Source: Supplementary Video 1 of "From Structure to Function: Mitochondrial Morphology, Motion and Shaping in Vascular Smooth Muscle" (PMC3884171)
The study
A review of how mitochondria are arranged, positioned and shaped in cells, comparing native with cultured cells, mainly vascular smooth muscle, and asking what these arrangements do for the cell.

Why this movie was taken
It illustrates mitochondrial behaviour in living cells. It is a single-panel greyscale fluorescence movie of a small field; the bright objects are labelled mitochondria on a dark background. The supplied caption does not give the cell type or the dye. The cells are most likely cultured vascular smooth muscle cells, and the paper's other live images use MitoTracker Green (labels mitochondria) or TMRE (brightness follows mitochondrial membrane potential), so which dye was used here is unsure. No treatment is mentioned. The printed clock (min:s) runs from 00:00 to 19:50 over 239 frames, so about 5 s per frame. Scale bar 2 µm. The image is only 70 by 50 pixels, so fine detail is limited.

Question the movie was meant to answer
Over about 20 min, do individual mitochondria change in position, length, shape or connection to their neighbours, and if so, how?

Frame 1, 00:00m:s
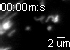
Mitochondria in what is probably a cultured vascular smooth muscle cell are being followed here, in a field only about 17 µm wide. Each has an outer membrane around an inner membrane whose proton gradient drives ATP synthesis. From other work, kinesin and dynein carry mitochondria along microtubules through Miro and TRAK adaptors, mitofusins and OPA1 fuse them, and Drp1 divides them. In native smooth muscle they tend to be short and largely stationary, whereas in cultured, proliferating cells they become more mobile and varied in shape. The movie asks whether single mitochondria travel, bend, lengthen or change partners over 20 minutes.

At the start, this sparse region, probably thin peripheral cytoplasm, holds several separate forms: two rounded mitochondria about 1 µm across, a wavy filament about 3 µm long, and beside it a hooked one ending in a brighter mass. That mass could be a folded end or several overlapping mitochondria. On the crowded side, straighter filaments run roughly parallel, suggesting alignment along cytoskeletal tracks, next to an intense body that is probably a cluster or a swollen mitochondrion. Its brightness cannot be read as higher membrane potential, because the dye is unknown and stacked mitochondria would also add signal. Small gaps between neighbours do not prove separation at this resolution, and one frame cannot show motion.

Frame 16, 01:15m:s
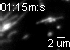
Mitochondria here are being transported and pulled out along tracks within seconds. The wavy filament reaches its hooked neighbour by about 00:10 and looks continuous with it at 00:25, but two parallel strands reappear by 00:50, so they probably slid alongside each other rather than fully fusing. The bright mass compacts, then spreads as thin processes extend from both sides, leaving a straight complex nearly 7 µm long. This supports folded or stacked mitochondria as the source of its brightness. Opposing motors on microtubules could produce such pulling.

The mass's lower lobe, visible at 00:10, is replaced by a separate small round mitochondrion at 00:25. Drp1-driven fission is plausible, though an overlapping neighbour could simply have moved out.

The two original round mitochondria move in bursts. One covers roughly 2 µm in about 10 s and elongates, a motor-like speed. On the crowded side, a filament extends outward from the bright body, parallel to its neighbours.

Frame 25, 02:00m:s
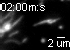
Mitochondrial transport here is stop-and-go and reversible, as expected when opposing motors and anchors compete. The larger round mitochondrion elongates at 01:20, travels almost 2 µm by 01:30, then becomes round and nearly stationary, so its stretch was probably motor pulling rather than growth. The other original round mitochondrion drifts slowly outward, then between 01:50 and 02:00 reverses and lengthens. At the same time a thin, arched filament extends about 2 µm from the crowded side to meet it. This could precede fusion, but they may only be touching or passing.

The long complex stays near 7 µm while its bright centre opens into what resembles a small loop of strands, further supporting folding or overlap. Its outer tip pulls back about 1 µm late in the interval.

Near the crowded side, the filament beside the bright body retracts about 1.5 µm, mostly by 01:30, as the body rounds. A dim gap now between them suggests a neighbour rather than an outgrowth as noted earlier, though fission remains possible.

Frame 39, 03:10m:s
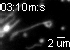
The long mitochondrial complex is stretching toward the crowded side while its opposite end folds into a ring. Its centre first appears as parallel strands, then opens into a loop from about 02:45. At 03:00 one arm still seems free, like a hook, but by 03:10 the outer process has gone and the loop looks closed. This strengthens the folding explanation, and the process was probably drawn in by motor forces or membrane tension. Whether the ends fused into a true ring is unresolved; elsewhere, ring mitochondria can form by self-fusion, often under stress.

The inner arm thins and lengthens, reaching the short filament beside the crowded region by 03:10. They look continuous, so fusion is possible, but overlap would look the same.

The earlier meeting of the arched filament and small round mitochondrion did not end in stable fusion: they part by 02:10. The round one moves inward and rounds up, while the filament travels about 5 µm outward, bending as it goes, as expected for motor-driven transport.

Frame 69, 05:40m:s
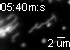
The long mitochondrion loses its inner connection, while a small round mitochondrion crosses it and leaves intact. The link to the short filament near the crowded side breaks at 04:10, is remade at 04:15–04:20 and is gone from 04:25, after which the gap widens to over 2 µm. Brief fusions ended by Drp1-driven division would fit, but so would a pulled tip touching or overlapping its neighbour twice.

The dim round mitochondrion beneath the arm touches it by 04:00, straddles it at 04:10 and stands on its other side from 04:15. There it resembles a side branch, yet it is clear of the shaft at 04:20. It then seems to lie along the inner end, slips off at 05:25, travels almost 3 µm within about 10 s and rounds up again with unchanged brightness. It therefore probably slid over the arm and was carried by it, rather than fusing.

The ring does not last: it compacts by 03:35, then leaves a small round body beside the filament, with a faint gap by 05:40. The body may have pinched off from the loop, but a neighbour is not excluded. A thin process shoots out nearly 3 µm by 04:25, swings around by 05:15 and shortens to a hook, probably a motor-pulled tip losing its track. The shaft, straight until 04:40, then turns wavy, suggesting lost tension. Two other round mitochondria barely move, so transport is selective.

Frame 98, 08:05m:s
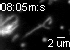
The long mitochondrion folds both ends, then pays out a thin arm toward the crowded region and briefly meets the short filament again. Its outer hook swings to the opposite side by 06:05 and collapses into a compact tangle by 07:15. Its inner end folds into a short hairpin at 06:20–06:45, then snaps straight inward at 06:50 with a faint thread ahead that is not evident at 07:15. Between 07:35 and 07:40 the arm advances about 3 µm and looks continuous with its neighbour; by 08:05 its tapered tip has withdrawn about 1 µm. In other cells, kinesin-1 pulls such thin, rapidly retracting tubules from mitochondria along microtubules (PMC10215794), and short-lived "kiss-and-run" fusions occur (PMC3359327); here, overlap remains possible.

The small body beside the shaft opens into a loop by 06:30 and is later replaced by a side branch as the tangle unfolds. This weakens the earlier pinching-off idea: it was perhaps still attached, or had fused again.

On the crowded side, a hairpin-like mitochondrial profile gains a longer, more continuous arm. Three round mitochondria hardly move, including the one that crossed the shaft earlier, so pulling remains selective.

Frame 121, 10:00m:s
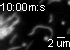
The long mitochondrion has probably divided, and its larger part keeps being pulled and slackened. The outer hook's two arms meet at a bend until 08:10; by 08:15 the join is faint, and at 08:20 the outer arm stands alone as a rod about 2 µm long, in the place it held before, while the shaft end slides inward. The gap persists through 10:00. Nothing is seen arriving and the total fluorescence does not rise, so a newcomer is unlikely. Drp1-driven fission at the bend fits best, although the arm could have been a separate mitochondrion already lying against the tangle.

Meanwhile the inner arm shoots about 2.5 µm toward the crowded region and runs alongside the short filament without merging, which weakens the earlier fusion reading there. The arm withdraws slowly, then folds back at 09:20, while the other end extends, bends, swings outward by 09:30–09:40 and curls beside a round mitochondrion by 10:00. Competing motors and slack would explain this.

A filament enters below and nears another round mitochondrion; contact is unresolved. On the crowded side, a process projects beyond the hairpin's bend, suggesting crossed or branched mitochondria rather than one folded filament. The bright body disperses, probably through rearrangement, so its dimming does not show depolarisation.

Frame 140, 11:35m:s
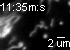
The long mitochondrion thins near its outer end, apparently divides there, and its larger part recoils into a knot. Its inner arm pulls back, darts about 2 µm toward the crowded region at 10:20–10:25 and has begun to recoil by 10:30, while its outer end stays curled against the round mitochondrion. One site on that curl dims progressively from 10:30 to 10:40; at 10:45 a clear gap stands there. An end piece roughly 2 µm long, as bright as the curl had been, remains beside the round mitochondrion until it moves off by 11:00. Drp1-driven constriction under tension would explain this, and it is the best fission candidate so far; two mitochondria lying end to end is a less likely alternative. The round partner barely moves and keeps its shape, arguing against stable fusion.

The larger part shortens from over 8 µm to about 6 µm. By 11:05 its outer half is a compact tangle with stubby projections, and by 11:35 the shaft is wavy, as expected after tension is released. The rod bends and moves about 1 µm closer but stays separate.

Below, the entering filament reaches another round mitochondrion; by 11:35 they look continuous, with a larger, brighter end and a small body beyond. Fusion is plausible, but overlap would also add brightness.

On the crowded side, the hairpin's extra process disappears by 10:15, and the bright body re-concentrates, supporting rearrangement as the cause of its earlier dimming.

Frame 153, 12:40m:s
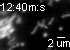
A thin mitochondrion is drawn across the whole sparse region within about 20 s, while other mitochondria keep switching between pulled-out and compact forms. At 11:50 the small body beyond the lower round mitochondrion is gone and a thread stands in its place; by 11:55 it is nearly 5 µm long and advancing outward beside the long mitochondrion. At 12:05 it is much fainter, in line with a second faint segment beyond the rod, and by 12:10 only the outer segment remains. Probably one mitochondrion was stretched and carried past, at about 0.4 µm/s and then faster than 1 µm/s, as motors could do. It seems to join nothing on the way.

On the crowded side, the hairpin's outer arm shortens by 11:45, curls, and by 12:40 is a rounded body separated from the straight filament. Fission at the bend is possible, but so is a neighbour folding up alone. The adjacent bright body spreads into several strands.

The filament below leaves the round mitochondrion at 11:55, touches it again at 12:05–12:20 and shows a narrow gap by 12:40, weakening the earlier fusion reading.

The outermost round mitochondrion becomes two-beaded at 12:10, just after the thread passes, then is round again by 12:15–12:20, about 1.4 µm away, so transport probably stretched it without dividing it. A filament also enters nearby.

The long mitochondrion's shaft straightens as its tip draws in slightly and its tangle raises two prongs, suggesting renewed tension. The rod tilts toward it but stays separate.

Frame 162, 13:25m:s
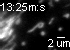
The long mitochondrion is pulled hard toward the crowded region, and its outer tangle reorganises into a loop. Its pronged form changes little until 13:10. By 13:20 the inner arm has advanced about 2 µm, with a faint thread ahead, and the prongs have gone; by 13:25 the tip has sprung back over 1 µm, leaving a lasso shape. This fits a motor-pulled tip that partly loses its hold. I now read the prongs as slack folds or short branches that were drawn in, rather than signs of tension. The loop resembles the one at 03:10, so this end folds repeatedly; self-fusion into a closed ring is unproven.

Near the outer edge, a filament collapses into a compact, lobed body between 13:00 and 13:10, probably recoiling after release. The lower filament withdraws from its round neighbour, which stays put, further supporting contact without stable fusion. The rounded body beside the crowded region narrows as a thin process appears beyond it, parallel to nearby filaments, perhaps pulled along the same tracks. The rod stays separate.

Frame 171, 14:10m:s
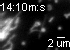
Several mitochondria throw out or retract long, thin sections within 5–10 s, too fast for growth, so existing membrane is probably being pulled and released. The long mitochondrion's loop crumples into a lobed tangle by 13:30, supporting a coiled end over a stable ring. The tangle then shrinks as a new arm, about 3 µm long, appears between 14:05 and 14:10, running from the inner tip back to the round mitochondrion beneath. The tip probably folded back, drawing slack from the tangle, though an arriving neighbour is possible and contact does not show fusion.

A faint mitochondrial thread enters from the outer edge at 13:25–13:40, beside a dim mitochondrion that is itself drawn into a long arc. By 13:45 the thread's tip has apparently shot about 7 µm inward, across that round mitochondrion, and it reaches furthest at 13:50. It then reverses, gliding outward at about 0.2 µm/s until 14:05 and slowing. Opposing motors would fit this fast run and slow return. The round mitochondrion stays compact throughout, so it was probably crossed rather than fused. The dim arc collapses by 13:50 and rounds up by 14:10.

Beside the crowded region, a curved arm appears at 14:00 and seems to join the elongating body by 14:10, restoring a hairpin outline; this leaves the fission suggested at 12:40 uncertain.

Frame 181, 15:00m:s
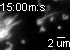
The long mitochondrion winds its slack into a ring, then apparently releases it as a thin outward arm. From 14:20 the folded inner tip draws in while the tangle opens; by 14:35 a ring is clear, and at 14:50 it is about 2 µm across, its short stalk still touching the round mitochondrion. By 15:00 the ring is compact and a tapered arm over 4 µm long runs past the rod, reversing the earlier inward pull. Motor pulling on stored membrane fits this speed, but the faint thread seen at 14:10 could have swung into line instead. That thread stayed across the round mitochondrion until at least 14:50, so its glide stalled there. The round partner turns triangular at 15:00 with a faint link to the ring, suggesting traction through attachment, not necessarily fusion.

Beside the crowded region, a spindle-shaped mitochondrion separates from the hairpin area, moves out by 14:35 and back by 14:45. By 15:00 it is gone and a tapered process stands nearby, probably the same mitochondrion drawn in. Below, a filament withdraws and curls into a hook.

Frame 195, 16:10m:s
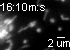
The long mitochondrion reverses its pull and opens its ring, while a neighbouring thread apparently divides. By 15:10 the outward arm has collapsed to a stub and the ring looks larger, consistent with reclaimed slack. By 15:25 an inner arm nearly 5 µm long reaches toward the crowded region and the ring has become a fork, so its ends had probably not stably fused. The arm recoils by 15:35, then re-extends as the fork compacts. Contact with the round partner is lost, again arguing against fusion.

Near the rod, a faint coiled mitochondrion apparently unrolls into a thread that reaches the round partner at 15:25 and spans about 9 µm past it at 15:35. By 15:45 a gap separates a short outer piece from the inner thread. Drp1-driven fission or tension breakage would fit, but two overlapping threads could part likewise. The inner thread leaves by 16:10, probably becoming the short filament below, while the briefly stretched round mitochondrion regains its shape.

The rod rounds up without visible division. The tapered process by the crowded region is drawn in by 15:10.

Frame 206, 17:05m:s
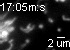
The long mitochondrion is pulled from several points at once, then draws most of its arms back in. From 16:20 to 16:30 its compact head opens into a fork, again arguing for folded membrane over a stable ring. The inner arm thins into a thread reaching the crowded region, while a faint side branch almost 2 µm long rises from the shaft. By 16:40 the thread has recoiled over 1.5 µm and the branch is shorter and thicker, consistent with motor-drawn tubules losing their grip; a crossing neighbour could also form the branch. By 17:05 a shallow arc with a central prong remains, the branch perhaps becoming its inner end.

One prong nears the round partner at 16:35–16:45, but the partner then moves away about 1 µm, so no lasting attachment formed. Farther out, the former rod, which had rounded up, becomes two-lobed at 17:00; this could be early constriction, stretching or overlap, and no separation is visible. Below, the short filament, probably the inner thread left by the break at 15:45, bunches against its round neighbour, parts from it, then trails from it as a faint thread, once more suggesting repeated contact rather than proven fusion.

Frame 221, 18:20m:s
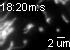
The long mitochondrion changes little until 17:40, then draws in its inner arm. By 17:55 its arc has bunched into folds, and by 18:20 it is a bright head with two short tails, about 3 µm long. The extra brightness probably reflects stacked membrane, as before.

A thin mitochondrial thread, probably the outer piece left by the break at 15:45, visits two partners in turn. It comes close to the round partner at 17:20–17:25, draws back, extends again to meet it without a visible gap at 17:50, and parts by 17:55. By 18:05 it has swung outward nearly 2 µm to the rounded former rod, and they look continuous. This resembles brief probing by a pulled tip, and the lack of lasting attachment argues against stable fusion with the first partner. The former rod had already become a compact oval, weakening the early-constriction reading; its angular form at 18:20 suggests pulling at a contact, with fusion unproven.

Below, the faint thread trailing from the other round mitochondrion lengthens from 17:10 and curves into it until 18:20, unusually lasting here. A tether or narrow fused tubule is possible, but not distinguishable from overlap.

On the crowded side, a straight process extends about 1 µm by 17:50–17:55 and then withdraws along the same line, as expected for motors pulling along a fixed track. The outer hooked filament straightens, bends and straightens again without dividing.

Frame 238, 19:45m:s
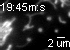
The long mitochondrion pays out a new tubule that meets a passing thread. Its folded head changes little until 19:15; a side process about 1 µm long stands there at 19:30, and by 19:45 it is a thin arm about 2 µm long, forming a T-junction with the thread. The head dims and spreads into a tripod, as expected if stored membrane is being drawn out by motors. The junction could precede fusion, but crossing would look the same.

That thread had left the outer round mitochondrion by 19:00 after reaching inward from 18:50, and the partner became compact again, arguing against lasting fusion.

Below, the round mitochondrion moves about 1 µm and its curved thread follows, while the thread's far end separates from the lower filament. Moving together favours a physical tether or narrow tubule over the chance overlap I left open earlier.

The crowded side's straight process lengthens at 19:00, shortens by 19:15, then repeats this along nearly the same line, strengthening the fixed-track explanation. Over 20 minutes, reshaping and transient contact are clear; fusion and fission remain plausible but unproven.

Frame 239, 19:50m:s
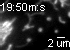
The new tubule from the long mitochondrion keeps its contact with the passing thread, but the junction pivots within these 5 s. The short inner stub, which lay nearly in line with the thread at 19:45, now lines up more with the tubule, turning the T into a lopsided Y. The stub may therefore be the tubule's own tip carried across the thread, which makes crossing somewhat more likely; a flexible, fused three-way junction could swing the same way. The tubule looks fainter and slightly kinked, perhaps because it is thinner or slack, while the tripod-shaped head barely changes.

Farther out, the tip of an arched filament advances about 0.6 µm, again compatible with motor pulling. The round mitochondria stay nearly still, and the lower one keeps its curved thread, so that tether still holds. The movie ends with this junction unresolved: mitochondria clearly change shape, position and contacts here, but lasting fusion is not demonstrated.

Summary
Mitochondria in this sparse cytoplasm, probably in a cultured vascular smooth muscle cell, behave as flexible membrane tubes that are pulled, released and folded. Elsewhere, almost all mitochondria in cultured vascular smooth muscle move (PMC4967731), kinesin and dynein drag them along microtubules, anchors hold them, and fusion and fission proteins remodel them. The movie shows the reshaping but not these molecules. The long mitochondrion straightens to nearly 7 µm by 01:15, loops at 03:10 and turns wavy after losing its inner contact by 05:40. A rod separates from its hook by 08:20, and an end piece separates at 10:45 after local thinning; both are probably fission. The rest recoils into a tangle by 11:05–11:35, forms a ring at 14:35–15:00 that opens into a fork by 15:25, and bunches into a compact head by 18:20. By 19:45 a new tubule has reached a passing thread. Arms appear and withdraw within 5–10 s, too fast for growth, so existing membrane is probably paid out and reclaimed. Faint threads also cross the region within seconds (11:50–12:10, 13:40–13:50). Round mitochondria mostly stay put, with occasional bursts of travel or stretching.

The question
The movie answers largely. Position, length and shape clearly change: a round mitochondrion travels about 2 µm within 10 s before 01:30, and the long mitochondrion goes from wavy filament (05:40) to pronged tangle (12:40), compact head with one arm (16:10) and tripod with a new tubule (19:50). Contacts also change, mostly briefly, as at 03:10–04:25 and 10:00–10:45. Division is probable but not proven. The strongest case is the outer end at 10:30–10:45, where one site dims before a gap opens and the end piece moves off; next is the rod (08:20), which stands where the hook's arm had been with no newcomer seen. The thread's break (15:45) is weaker, since overlap could explain it. No lasting fusion is demonstrated: a small round mitochondrion meets the long one at 04:00, crosses it and leaves at 05:25 with its brightness unchanged.

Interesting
1. Thin tubules repeatedly shoot out and recoil, sometimes along nearly the same line (17:55, 19:00–19:15). Motors probably pull on fixed tracks; in other cells such tubules need microtubules and the kinesin-1 KIF5B (PMC10215794). I am fairly confident of pulling, less so of which motor. Image labelled microtubules alongside mitochondria, and deplete kinesin-1 or apply nocodazole.

2. Both likely divisions happen in a mitochondrion that is repeatedly pulled, and its larger part shortens or recoils afterwards. In other cells, tensile force drives a DRP1-dependent fission of thin tubules (PMC10998583). The link to tension here is speculative. Image DRP1 at the thinning sites, and test whether blocking motors lowers the rate of separation.

3. The lower round mitochondrion keeps a faint curved thread from 17:10 to 19:50, which follows when it moves about 1 µm. It could be a tether or a narrow tubule like the nanotunnels described in heart cells (PMC10215794). I am moderately confident of attachment, not of continuity. Photoactivated matrix GFP would test content sharing; correlative electron microscopy would show membrane continuity.

